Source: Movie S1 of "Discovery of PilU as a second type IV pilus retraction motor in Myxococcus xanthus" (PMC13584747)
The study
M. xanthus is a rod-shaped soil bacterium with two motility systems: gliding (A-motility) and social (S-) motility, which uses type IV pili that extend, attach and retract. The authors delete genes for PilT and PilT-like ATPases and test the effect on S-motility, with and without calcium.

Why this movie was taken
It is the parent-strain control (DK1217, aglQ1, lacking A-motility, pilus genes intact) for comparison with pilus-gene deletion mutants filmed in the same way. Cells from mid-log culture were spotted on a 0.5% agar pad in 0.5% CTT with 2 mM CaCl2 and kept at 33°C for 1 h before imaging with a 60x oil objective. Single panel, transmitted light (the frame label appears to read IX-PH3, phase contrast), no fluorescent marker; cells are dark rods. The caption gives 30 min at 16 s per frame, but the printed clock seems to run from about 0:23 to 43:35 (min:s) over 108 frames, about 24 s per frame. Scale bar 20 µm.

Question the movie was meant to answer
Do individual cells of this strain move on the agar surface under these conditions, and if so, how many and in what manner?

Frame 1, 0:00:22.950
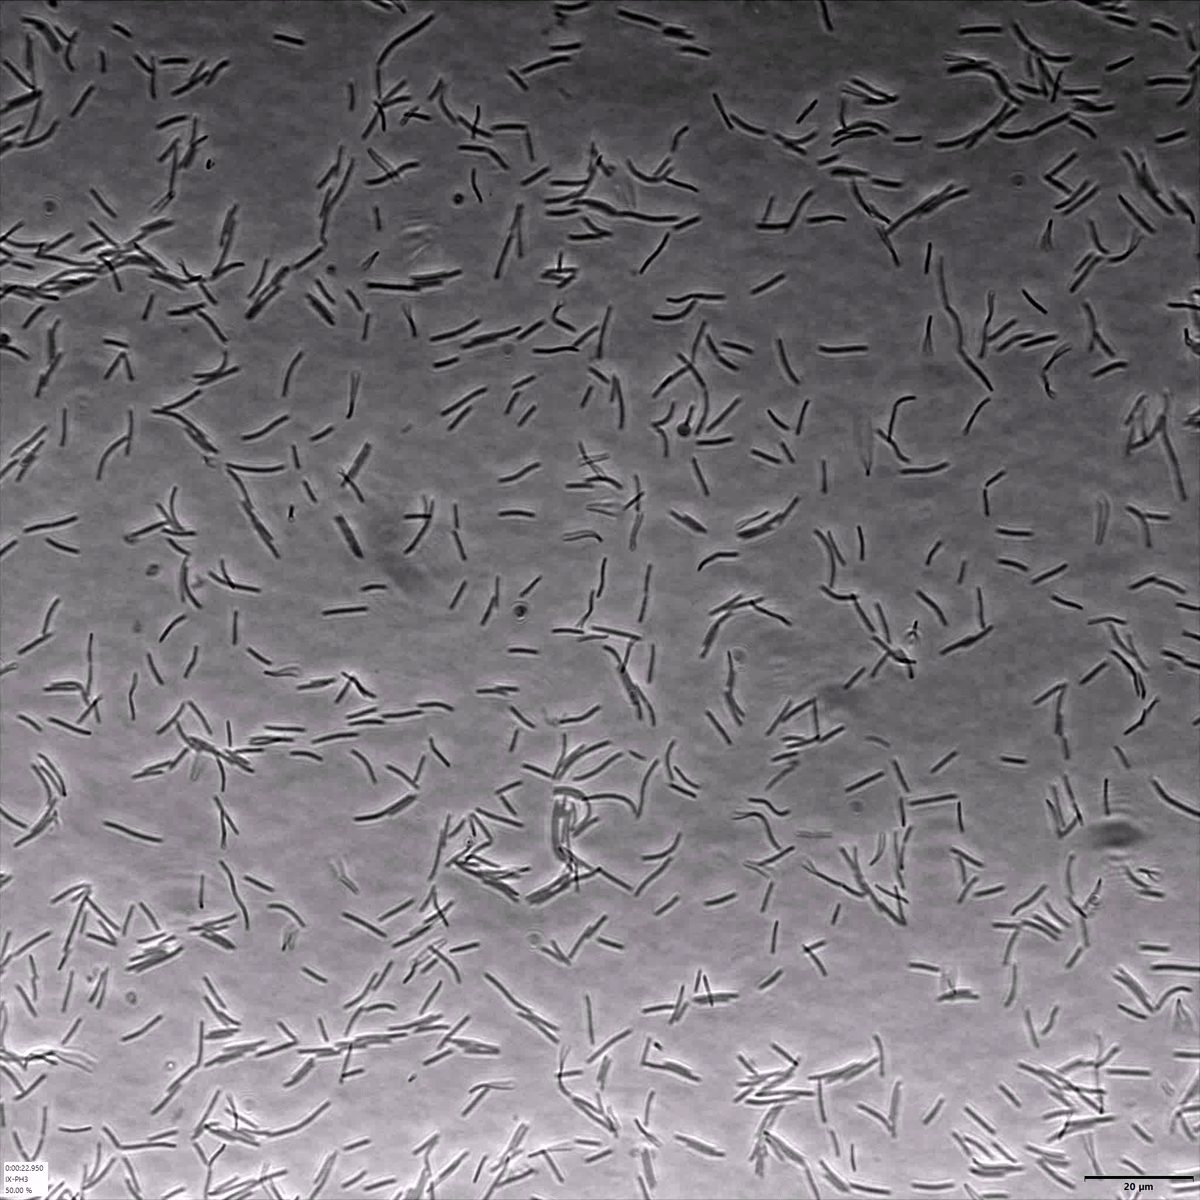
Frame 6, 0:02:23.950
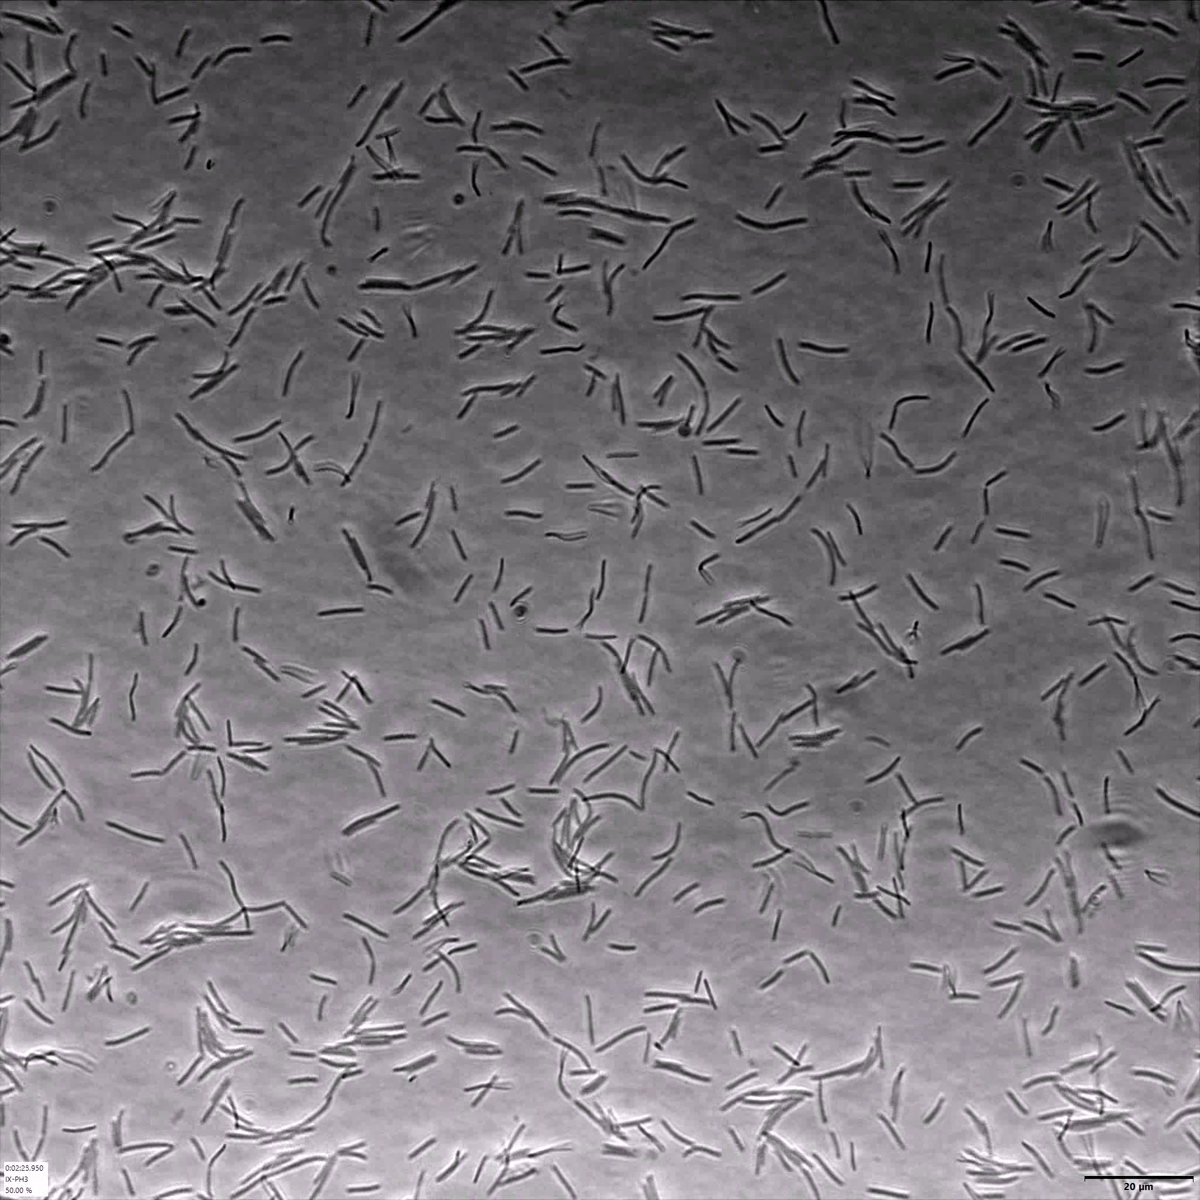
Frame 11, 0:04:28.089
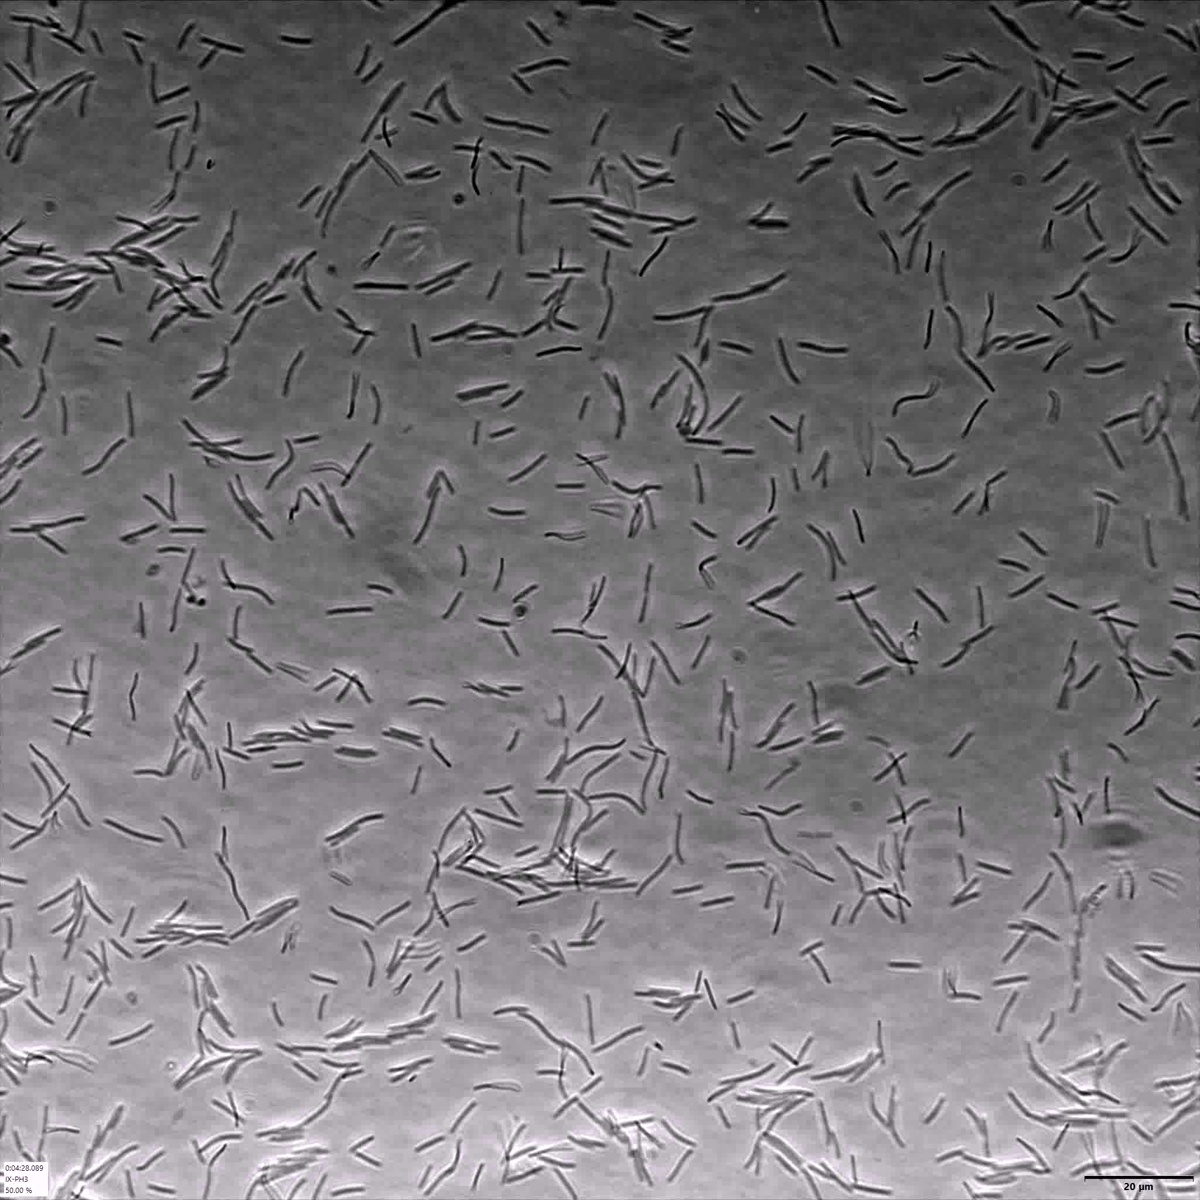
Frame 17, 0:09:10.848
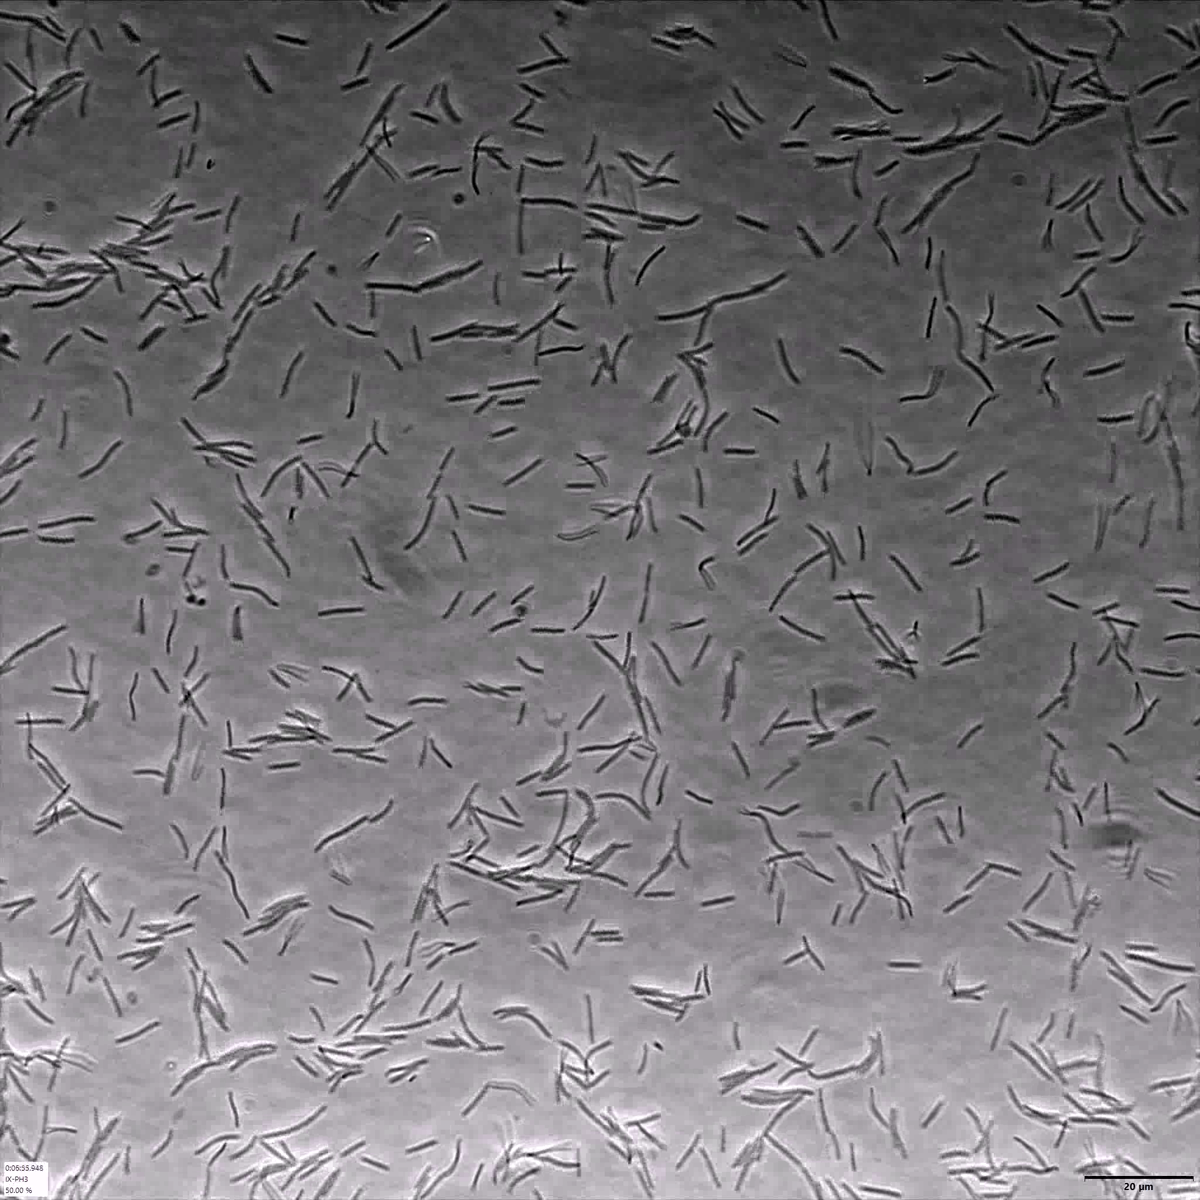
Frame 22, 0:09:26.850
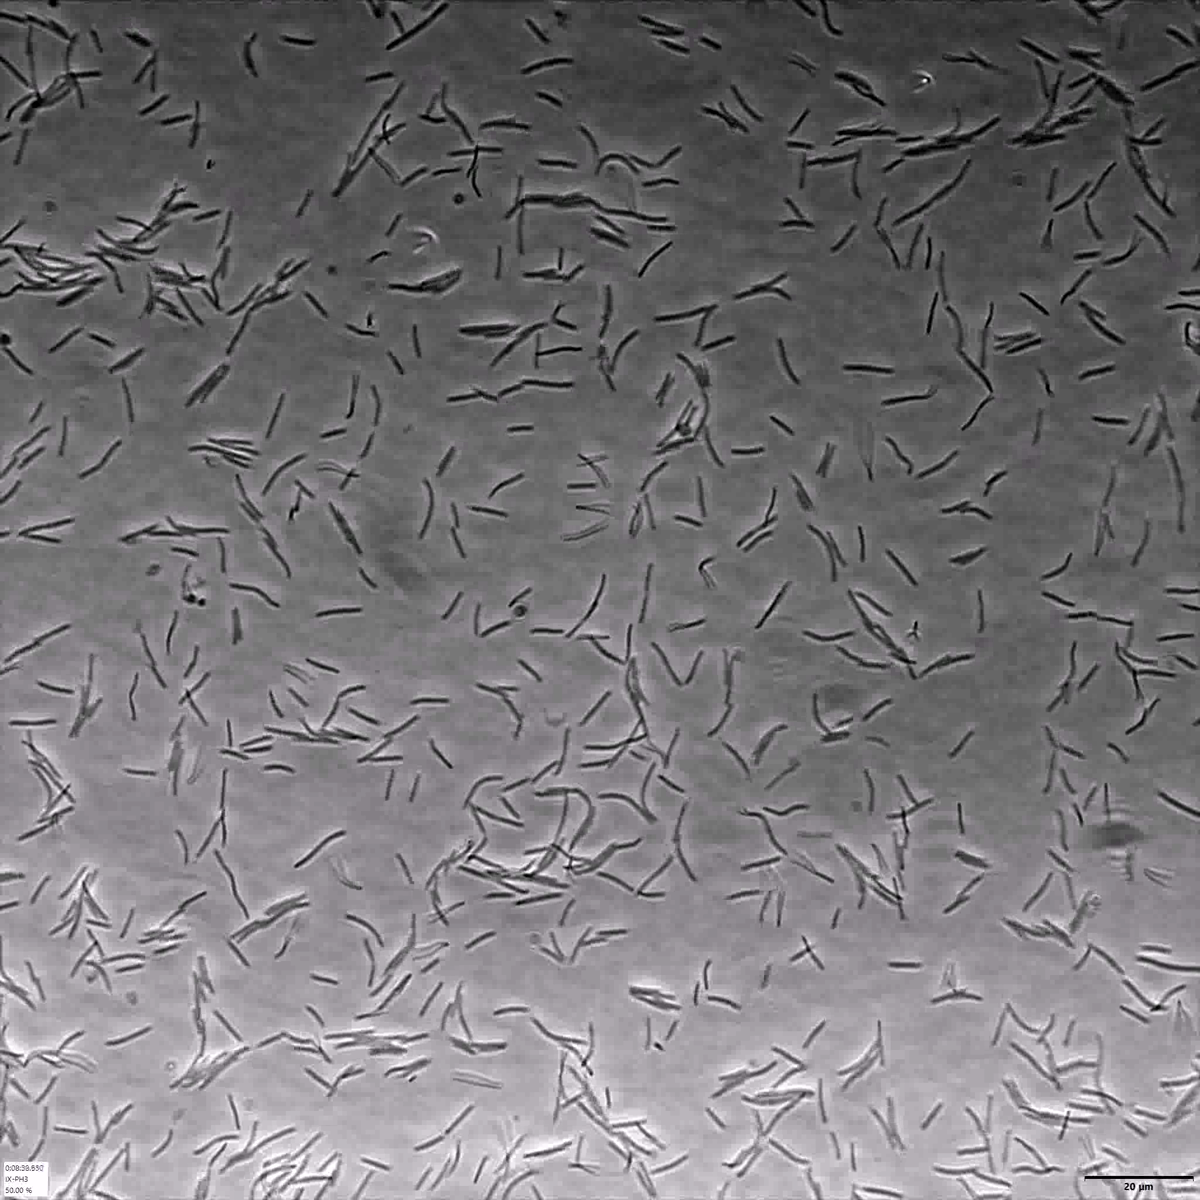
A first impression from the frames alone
Contacts last minutes, but group sites persist for the whole movie. Seen: individual links break within minutes, yet dense groups occupy nearly the same few places from 0:23 to 43:35, with long-lived bare patches between them. The horizontal file at the lower left and the ring region are repeatedly taken apart and rebuilt at or near the same site. Known: M. xanthus deposits exopolysaccharide (EPS), which anchors pili and promotes retraction. Inference: the network may have a memory stored on the agar, with EPS-rich patches or trails recapturing cells, so pairwise contacts turn over while hubs stay fixed. Simple crowding, short travel distances, immobile core cells or agar relief could give the same pattern.

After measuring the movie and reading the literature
Crowded spots persist because cells barely travel
In one 43-minute movie of pilus-driven Myxococcus with calcium, the crowded places last no better than in 10 of 10 simulations of short-stepping cells with no memory of the surface, leaving only a finer effect, cells reusing older paths, whose cause was not tested.

Two tests limit this report. EPS was never imaged on the agar and no EPS mutant was filmed, so the proposed chemistry is untested. The test that could be run, a simulation without surface memory, came out against the hub-memory idea in the calcium movie, but only partly so without calcium.

The first reader saw crowded places that stay put for 43 minutes while contacts turn over. The movie is sound: no repeated frames, 1.4 px net drift, about 24 s per frame. The sites do persist: all 5 named places stay above average density, by factors of 1.1 to 1.8. Contacts are longer-lived than stated; 38% of 242 tracked pairs still touch after 16 min, with a bias to slow cells.

Cells hardly go anywhere. Median net travel is 2.3 µm in 8 min (985 tracks) and 2.6 µm in 20 min (199 tracks), about half a cell length. I started rods at the real first-frame positions and moved them by steps taken from real tracks. At the end the real hubs were no denser than in 10 of 10 memory-free runs, at two scales, and bare patches matched too. Short travel is therefore enough here. Against this, mid-movie hub density at the coarser scale exceeded 9 of 10 runs, and the ring, left stream and group left of the ring rose above their null means. In the parent without calcium, bare patches stayed emptier than in 8 of 8 runs and the finer map correlated better than in 8 of 8, although its hubs were not denser. I do not claim that movie is memory-free.

A finer effect remains. Cells arriving on ground empty for about 3 min lie on older tracks more often than on side strips: ratio 1.60 with calcium (804 arrivals), 2.74 without (350) and 3.72 in pilU without calcium (165). All three exceed every null run. This is seen; its cause is not. The null has no collisions, alignment or pilus pulling, and in the few arrivals with long tracks about two-thirds of revisited ground was the cell's own. Trails, aligned files, retracing and agar relief cannot be separated.

The source paper counts movers and measures bulk EPS; nothing I read in it discusses sites or trails, though Fig 6 was available only as text. Trail use by A-minus S-plus cells and EPS on traversed ground are known at a coverslip interface (PMC4881031). What is left is a modest, unexplained path reuse on agar pads, with a calcium difference resting on one parent movie per condition.

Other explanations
1) EPS-rich patches recapturing cells as main cause of hub persistence, calcium movie: about 8%. For: path reuse; mid-movie excess at the ring. Against: hubs last no better than 10 of 10 memory-free runs. EPS not imaged.

The following concern only the leftover path reuse, and may combine.
2) EPS trails guiding cells: about 40%. For: above null in 3 of 3 movies; one curved arc in S5 used throughout the sampled frames; A-minus S-plus trail-following is known. Against: the arc stays partly occupied throughout; pilU without calcium also reuses paths; the null lacks collisions, alignment and pilus pulling.
3) Cells retracing their own path and files of aligned neighbours: about 45%. For: of fresh points in the few arrivals with long tracks, 66% (n=23) and 71% (n=10) were that same cell's earlier ground. Against: reversals are already in the null, though only within tracklets; long-delay returns are under-represented. With own ground removed, path still beat side strips, 0.64 against 0.20 (n=23) and 0.30 against 0.20 (n=10), too few to settle it.
4) Agar relief or aligned polymer: about 15%. For: reuse is nearly symmetric in reversed time, 1.58 against 1.56, but a steady state would give the same. 
5) Immobile core cells: contribute. About 5% of the area is occupied in over half the frames and holds 36% of occupied pixel-time, debris included.
6) Drift, repeated frames, focus: excluded.

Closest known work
Nearest: PMC4881031 (opened at passages; Sci Rep 2016). M. xanthus surface migration is stigmergic; isolated A-minus S-plus cells move along and appear confined to phase-dark trails, EPS stain coats previously traversed ground, and furrows are deeper where traffic is heavier. Same: pilus-driven cells using tracks. Differs: coverslip interface and expanding colony, with staining and profilometry. Left as new: only a measured excess of path reuse over a memory-free null on agar pads, 3 of 3 movies, cause unknown.

PMC4731782 (opened at passages): EPS-pilus binding said to keep single cells 'on track'; cites Psl trails in P. aeruginosa (Zhao 2013, not opened). Differs: cells in methylcellulose.
PMC2230681 (opened at passages): model with slime-trail following for A-motility and pilus-mediated alignment for S-motility.
PMC5554183 and PMC5253354 (search abstracts only): polymer alignment and furrows guide M. xanthus and twitching bacteria.

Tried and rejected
A first all-movie script returned nothing and was replaced. Raw map correlation was rejected as evidence of memory, since static mutants score higher. Single-frame real-versus-null maps were confounded by detection noise (real lag-1 correlation 0.87 against 0.97), so were repeated with 5-frame averages. Against a memory-free reading, a check also gave rod-scale correlation at the last frame of 0.333 without calcium against 0.21-0.22 null; with calcium it was 0.143 against 0.12-0.133 (SD 0.012-0.016), and at lag 80 0.184 against 0.153-0.163 (SD 0.009-0.013), a slight excess. Weak simulated trail-following (1.40, 1.46) could not be told from the null; strong gave 2.6-3.7, so weak memory with calcium cannot be excluded. Self-exclusion left too few arrivals. For pilU without calcium the null map is more persistent than the real one at both times (for example 0.91 against 0.85), uncorrected for segmentation noise.

